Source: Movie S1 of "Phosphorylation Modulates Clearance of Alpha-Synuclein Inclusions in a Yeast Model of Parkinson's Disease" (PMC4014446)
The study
The authors express human alpha-synuclein (aSyn), the main protein of Lewy bodies, in budding yeast (Saccharomyces cerevisiae). They compare the wild-type protein with mutants at serine 129, a site that can be phosphorylated, and ask whether this site affects toxicity, localisation, aggregation and removal of the protein.

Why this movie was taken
It is the wild-type half of a live-imaging comparison; a companion movie shows the S129A mutant, which cannot be phosphorylated at that site. Cells carry two genomic copies of wild-type aSyn-GFP (green). Nuclei are marked with NLS-TagRFP657 (red). Both are driven by the GAL1 promoter, switched on by moving cells from raffinose to galactose medium. Single panel: a 3D rendering of confocal z-stacks in a box of 26.83 x 26.83 x 10.50 µm (z step 0.35 µm). Stacks were taken every 10 min for 18 h after induction, with some exceptions; no clock is printed, and the file has about 60 distinct frames, so the exact time of each frame is uncertain.

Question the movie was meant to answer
Where in the cell is wild-type aSyn-GFP after induction, and does its distribution change over time?

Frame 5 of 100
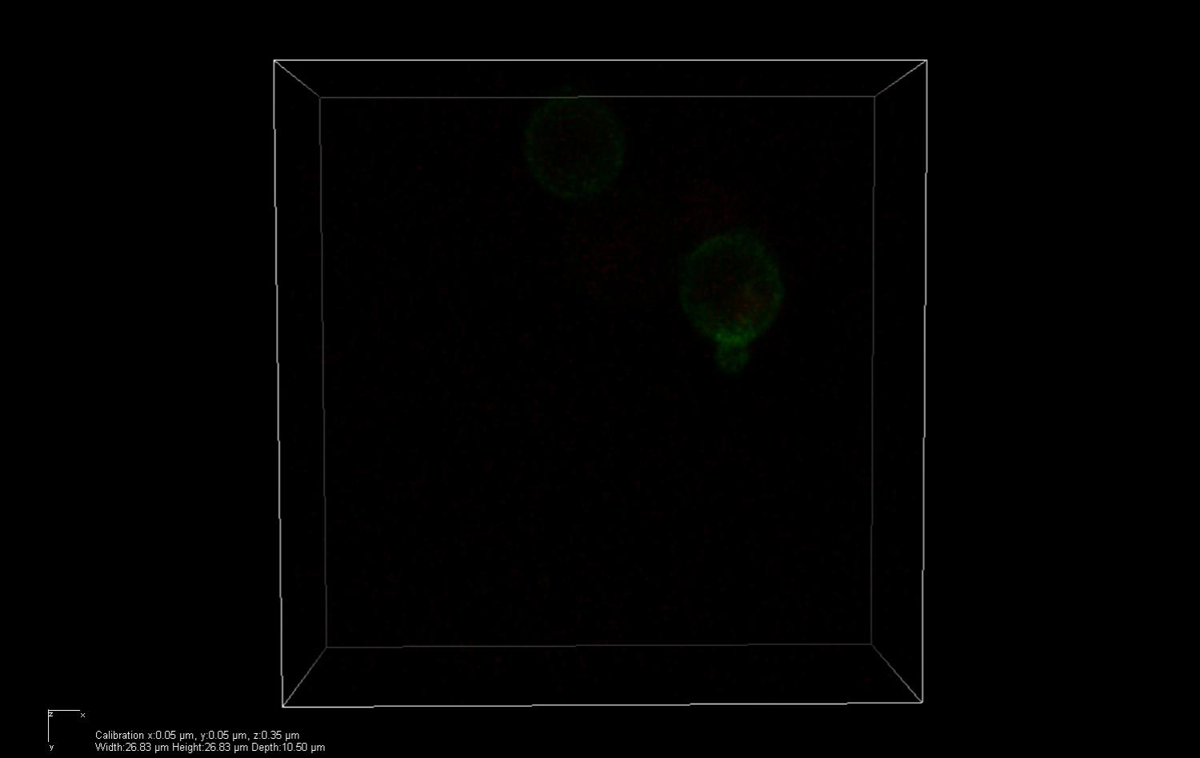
These budding yeast cells have begun making human alpha-synuclein, and the earliest visible protein is already at the cell edge. In galactose, Gal3 relieves Gal80's block on Gal4, which turns on GAL1-driven aSyn-GFP and the NLS-TagRFP657 nuclear marker. aSyn has no transmembrane segment; its N-terminal region folds into a helix on acidic, curved membranes. The experiment asks whether the wild-type protein, with serine 129 available for phosphorylation, stays on the membrane or goes on to form cytoplasmic inclusions, as it does at higher doses in other yeast work.

Here, two cells carry a thin, nearly continuous aSyn-GFP rim around a darker interior, with no distinct cytoplasmic inclusions, so membrane binding predominates at this low level. One of them has just budded. At the start, its rim was nearly twice as bright at one tip as elsewhere; a labelled bud then grew from that tip, and the site became about three times as bright as the rest of the rim. aSyn was therefore enriched before there were overlapping mother and bud membranes to explain it. In other yeast work, aSyn reaches the plasma membrane through the secretory machinery and gathers at bud sites with the vesicle protein Sec4 (PMC12514572), so polarised vesicle delivery is a likely cause here. The nuclear marker is faint, strongest in the budding mother on the side toward its bud. Two neighbours show weak marker signal and almost no aSyn-GFP, so induction is probably uneven between cells.

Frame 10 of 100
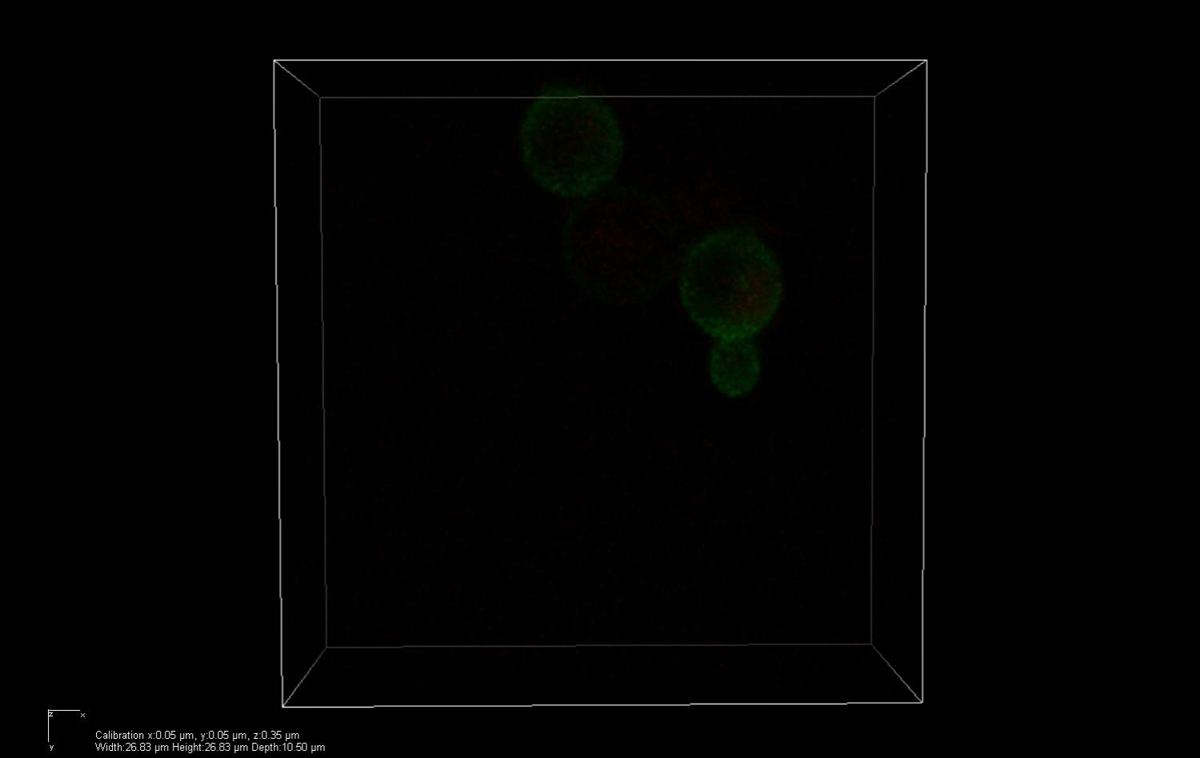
The cells keep making aSyn faster than they remove or dilute it, and the protein still goes mainly to the plasma membrane. The rims of the upper cell and the budding mother are stronger, with more diffuse aSyn-GFP inside, which could be a growing soluble pool or membrane above and below the cell's middle. A darker region in the mother is probably the vacuole, which excludes the protein.

The bud has widened by roughly half and stays labelled throughout, so this amount of aSyn has not stopped polarised growth. The bud probably receives aSyn through the open neck while its new membrane offers fresh binding sites; the junction now stands out less against the brighter bud.

The neighbour between the two bright cells has gained a faint rim, so its induction is late or weak rather than absent, and even low aSyn finds the membrane. Its NLS marker looks slightly more centred, but remains too weak to outline a nucleus. No persistent, distinct inclusion is evident.

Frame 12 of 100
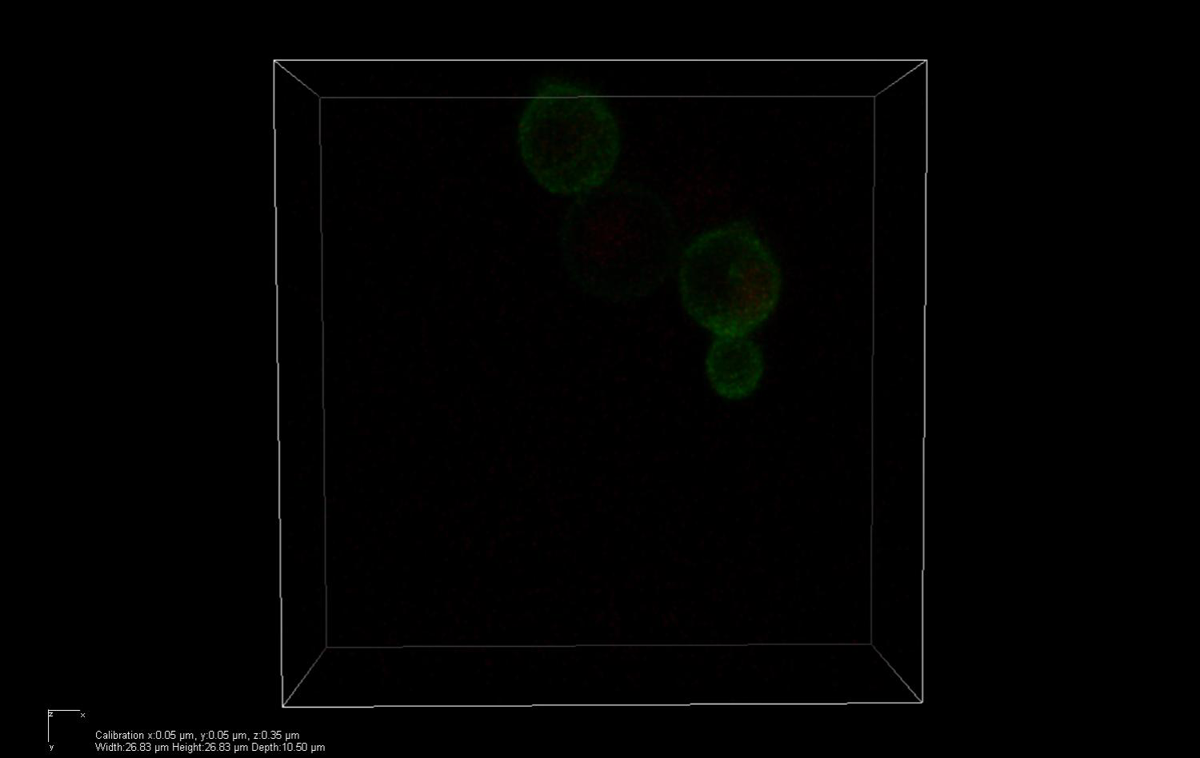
The budding mother keeps directing growth into its daughter, and aSyn still follows the plasma membrane. The bud is about 15% wider while the mother's size is unchanged, and its aSyn-GFP now reads more clearly as a rim around a dimmer centre, so membrane binding keeps pace with the expanding surface. The NLS marker remains on one side of the mother, with no distinct spot in the bud, so the nucleus has probably not yet entered it, though the signal is too weak to be sure.

Inside the mother, the dark compartment, probably the vacuole, is better defined. A faint aSyn-GFP patch lies between it and the NLS signal, and a hint of it was present at the previous time. It could be cytoplasm squeezed between the two organelles, aSyn on internal membranes, or an early cluster; it is too weak to call an inclusion. The middle neighbour keeps only its faint rim, so cell-to-cell differences in expression persist.

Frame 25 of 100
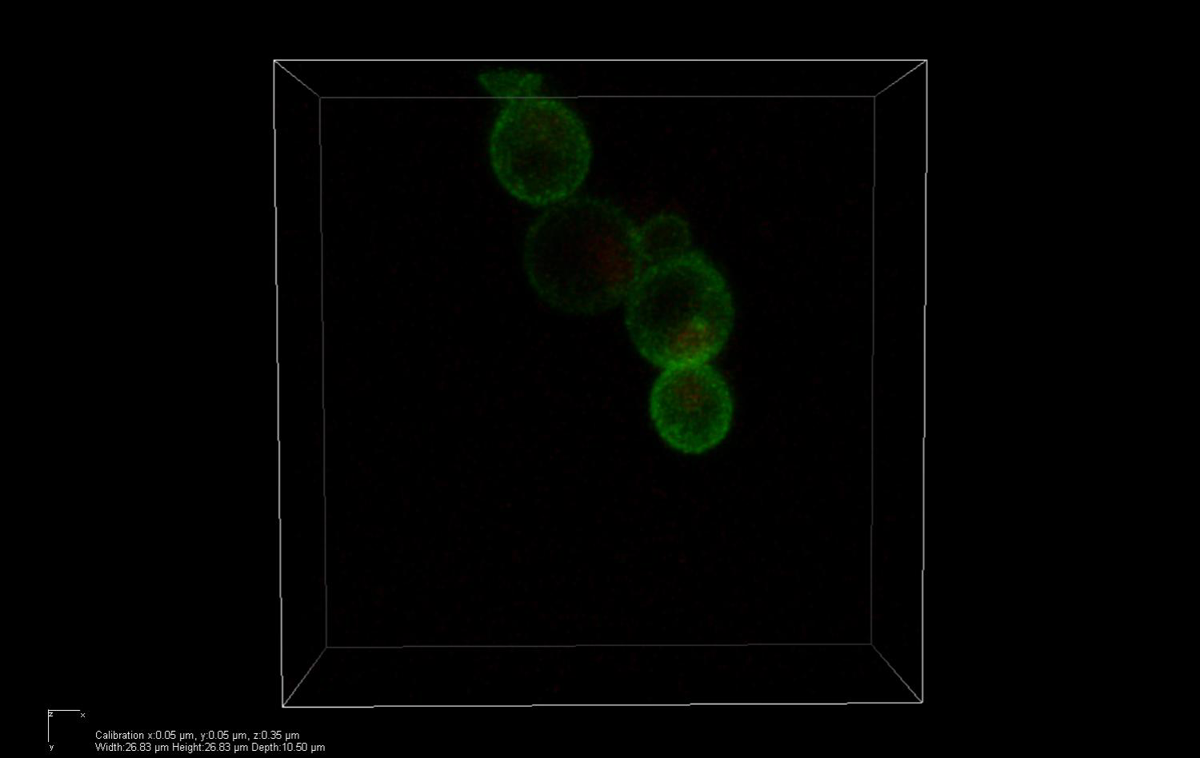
The budding mother has carried out nuclear division while aSyn kept accumulating. The NLS marker moved to the neck, then extended through it, and now forms separate patches in mother and daughter. Yeast divides its nucleus without dismantling the envelope, and dynein and the spindle normally pull it through the neck. The daughter is nearly half again as wide, with a brighter aSyn-GFP rim, so this dose blocks neither growth nor nuclear segregation. The bright neck does not show whether cytokinesis is complete.

The weakly expressing neighbour has also begun budding: a faintly rimmed bud appeared beside it, and its NLS signal shifted that way. The matching low aSyn level supports this parentage, although the bud also touches the bright mother. The upper cell probably has a labelled bud too, cut off by the imaged volume.

In the mother, the faint internal patch became a compact spot while the nucleus was away at the neck, more than a micrometre from it in projection. The spot stayed in the mother's middle during nuclear division, and only came back beside the NLS signal when her nucleus returned. This favours a small cytoplasmic aSyn cluster or vesicle group over squeezed cytoplasm or a nuclear deposit, but most signal remains peripheral.

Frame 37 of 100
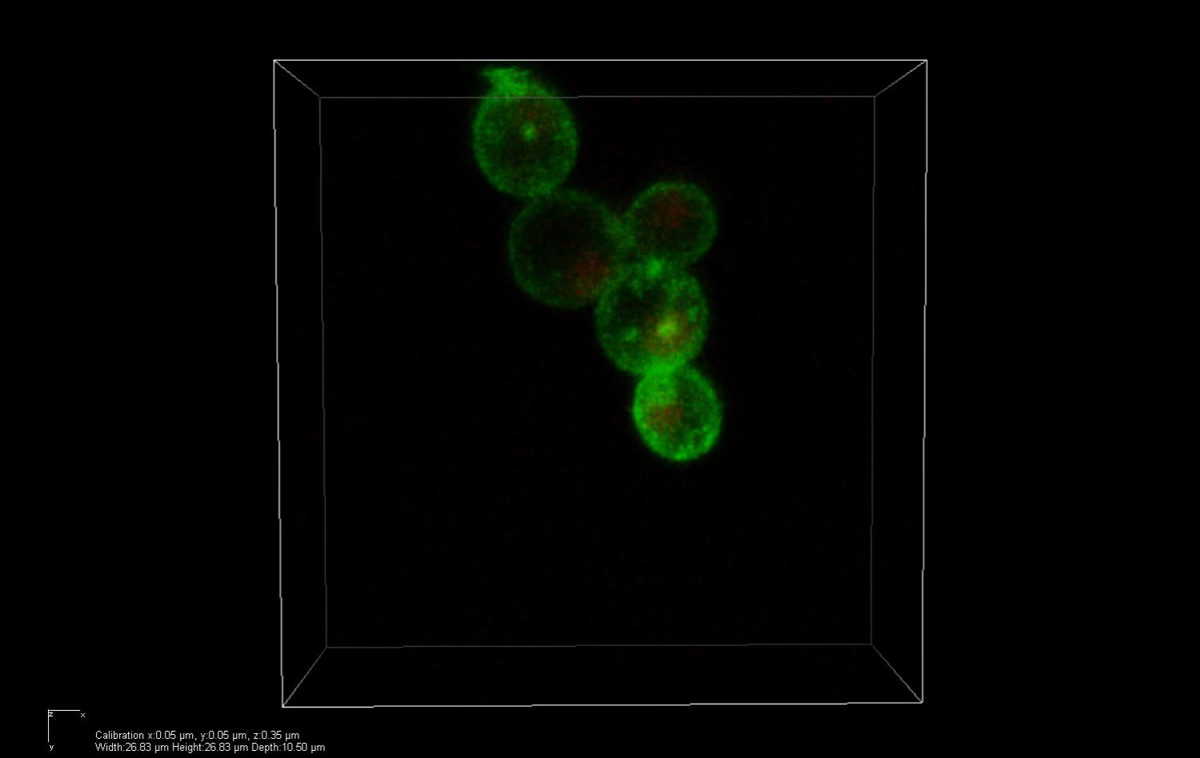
Alpha-synuclein in the more strongly expressing cells is now moving beyond a purely membrane-bound state and collecting into cytoplasmic foci. In the bright mother, the faint patch sharpened early in the interval into a focus that persisted against the NLS signal, and smaller foci later joined it near the vacuole and cell edge. This supports the cluster reading. The focus overlaps the nucleus in projection, but probably lies beside it. The upper cell gained its own compact focus, preceded by a weaker patch, and the bright daughter's rim has become spotty. The rims remain, so foci add to the membrane pool; they could be protein aggregates or aSyn-coated vesicle clusters, which GFP alone cannot separate.

The weakly expressing neighbour acts as an internal comparison: its bud widened by more than half and gained an NLS patch late in the interval while the mother kept one, so its nucleus has divided. Neither shows a clear focus, which fits a dose threshold. No bud can be outlined on the bright mother or daughter, but the aSyn at their junction brightens and broadens late in the interval. A new bud hidden by overlap could cause this, so there is no evidence that they have stopped cycling.

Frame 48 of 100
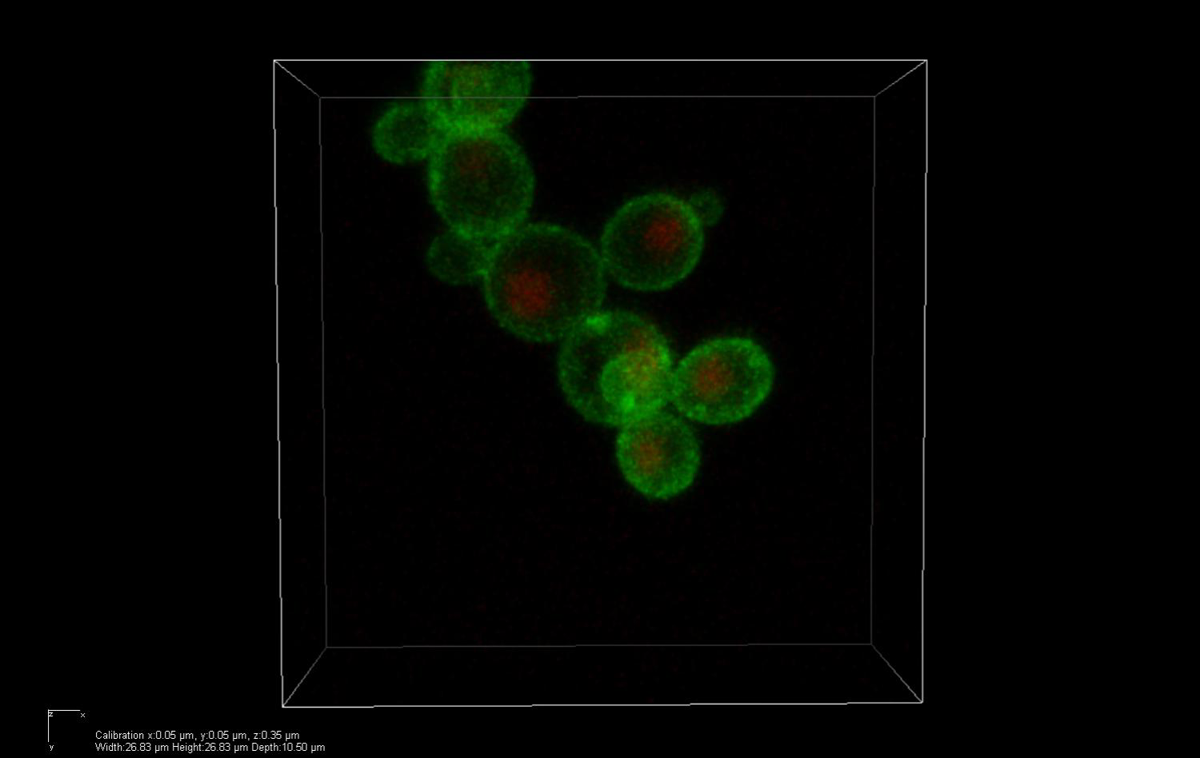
The colony has entered another round of division while carrying membrane-bound aSyn and foci, so this dose does not stop the cell cycle. A bud from the bright pair emerged where their junction had been brightening, enlarged and gained its own NLS patch while both older cells kept theirs. A second growing, rimmed body overlaps the bright mother, probably another bud above or below it rather than an internal inclusion; parentage is unclear.

The weakly expressing mother and its daughter also appear to bud, each with its NLS signal shifted toward the new bud.

The foci are mobile and perhaps reversible. The upper cell's focus went to the cell edge and then weakened, while the bright mother's perinuclear focus lost its compact form, although overlap may hide it. Its peripheral focus persists, and the daughter has foci near its far edge. Dilution into buds, dispersal or clearance could contribute; vesicle clusters would readily explain such mobility, but GFP cannot prove it.

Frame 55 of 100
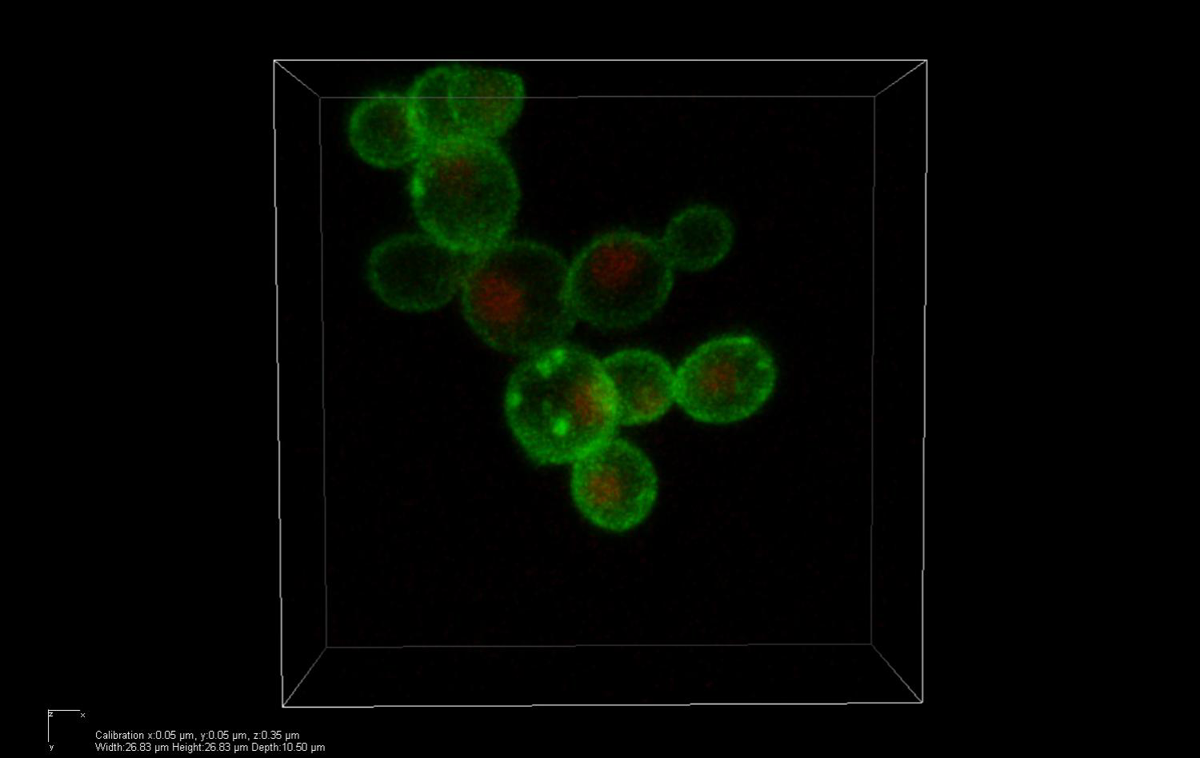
The more strongly expressing cells are building up aSyn foci again, so the earlier loss of focus was temporary or partly hidden. The body overlapping the bright mother has swung out beside her and carries its own NLS patch, showing that it is a separate cell, probably her nucleated daughter. With it out of the way, the mother shows several discrete foci: a pair at the edge where one was already present, another peripheral one, and at least two deeper inside. The strongest inner focus probably matches the bright spot persistently seen within the overlap. Its position away from the NLS signal argues against nuclear aggregation, though the cell may also have rotated. The upper cell's edge focus has sharpened too, which suggests renewed clustering near the plasma membrane.

The weakly expressing mother and daughter have greatly enlarged their buds, but each nucleus remains in its mother. They keep thin rims without clear foci, again fitting a dose threshold; growth may be diluting their aSyn about as fast as it is made.

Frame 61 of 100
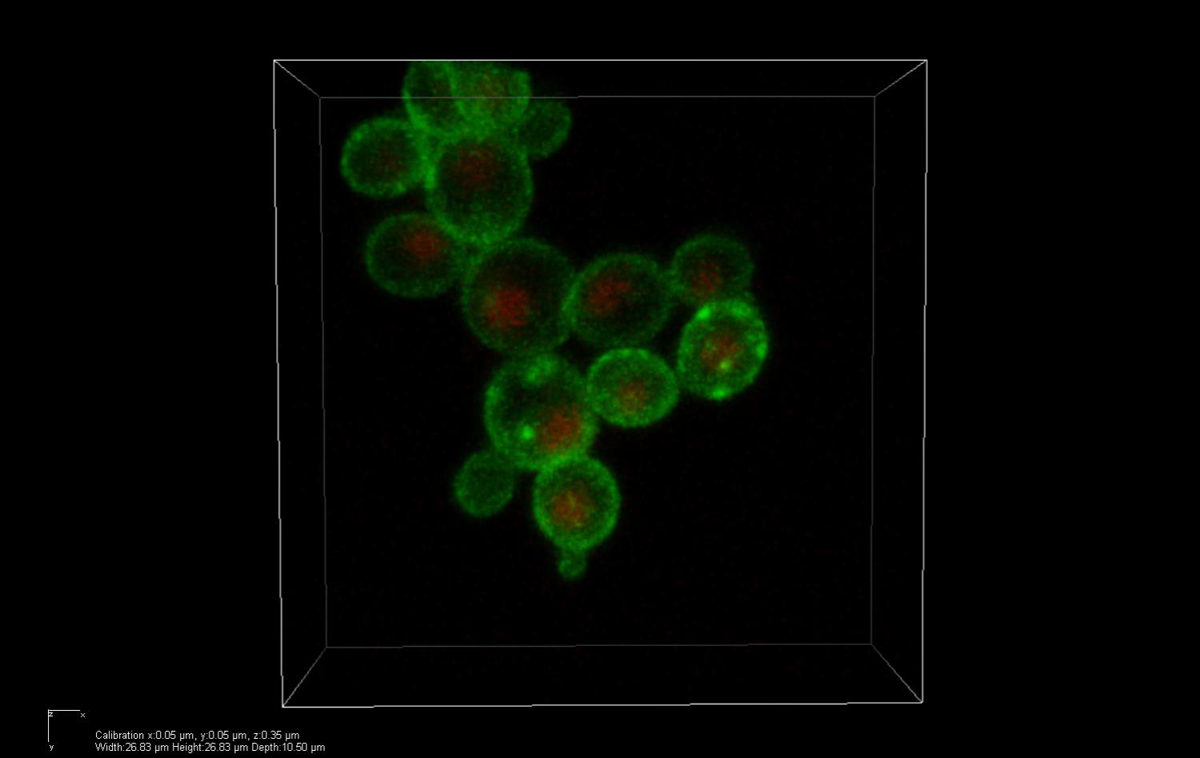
The cells with foci keep dividing, and the mother's foci are so far not visibly shared with her new bud. The bright mother produces a bud that enlarges quickly with a rim and diffuse aSyn-GFP, but no focus or NLS patch. Her strongest inner focus stays behind, though smaller, while the edge pair blurs into a patch and another peripheral focus fades. In other yeast work, aggregates tend to stay in the mother; here a narrow neck or tethering could explain it. Her lower daughter later starts its own bud, so inheriting aSyn has not prevented cell-cycle entry.

The far daughter of the bright pair has separated from its neighbour and rotated away. It now shows several edge foci and one overlapping its NLS signal, probably above or below the nucleus; rotation may have revealed some of them.

Both weakly expressing cells complete nuclear division: an NLS patch appears first in the mother's bud, then in her daughter's, while each parent keeps one. They still lack clear foci, consistent with the dose threshold.

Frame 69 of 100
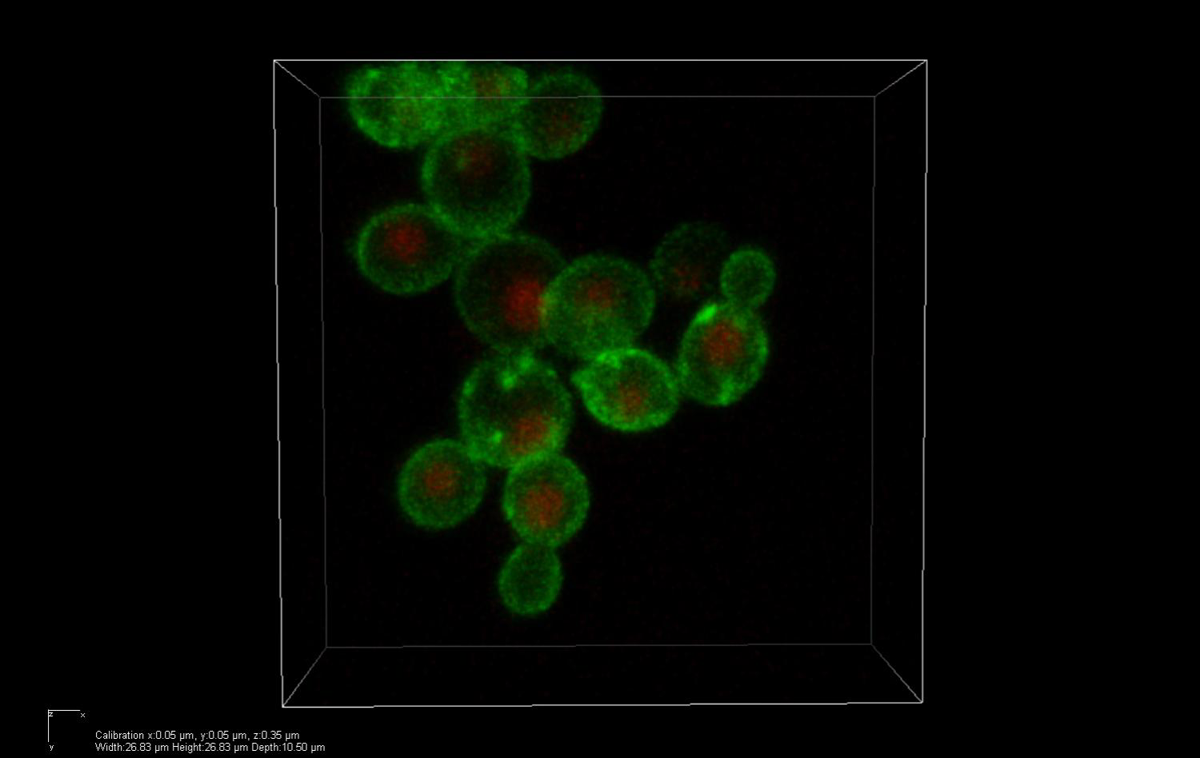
The cells partition nuclei between mother and bud, but not their aSyn foci. In the bright mother, the NLS marker stretches toward her bud, enters beside the neck, then centres in the bud while she keeps her own patch. Her strongest inner focus sits close to that neck during division, yet stays behind, and the nucleated bud shows only rim and diffuse aSyn. This strengthens the case for retention. Because a nucleus passed through, neck width alone is a weaker explanation; nuclei are actively pulled, whereas foci are probably tethered or slow-moving.

Division continues elsewhere. The lower daughter's bud doubles in width without a focus or NLS patch. The far daughter grows a focus-free bud while keeping edge foci, the brightest near the bud's base. The cell between her and the bright mother gathers aSyn at a small pointed projection, probably a bud emerging.

The weak mother's nucleus shifts toward her daughter, where diffuse aSyn brightens without clear foci; an overlapping bud could explain both.

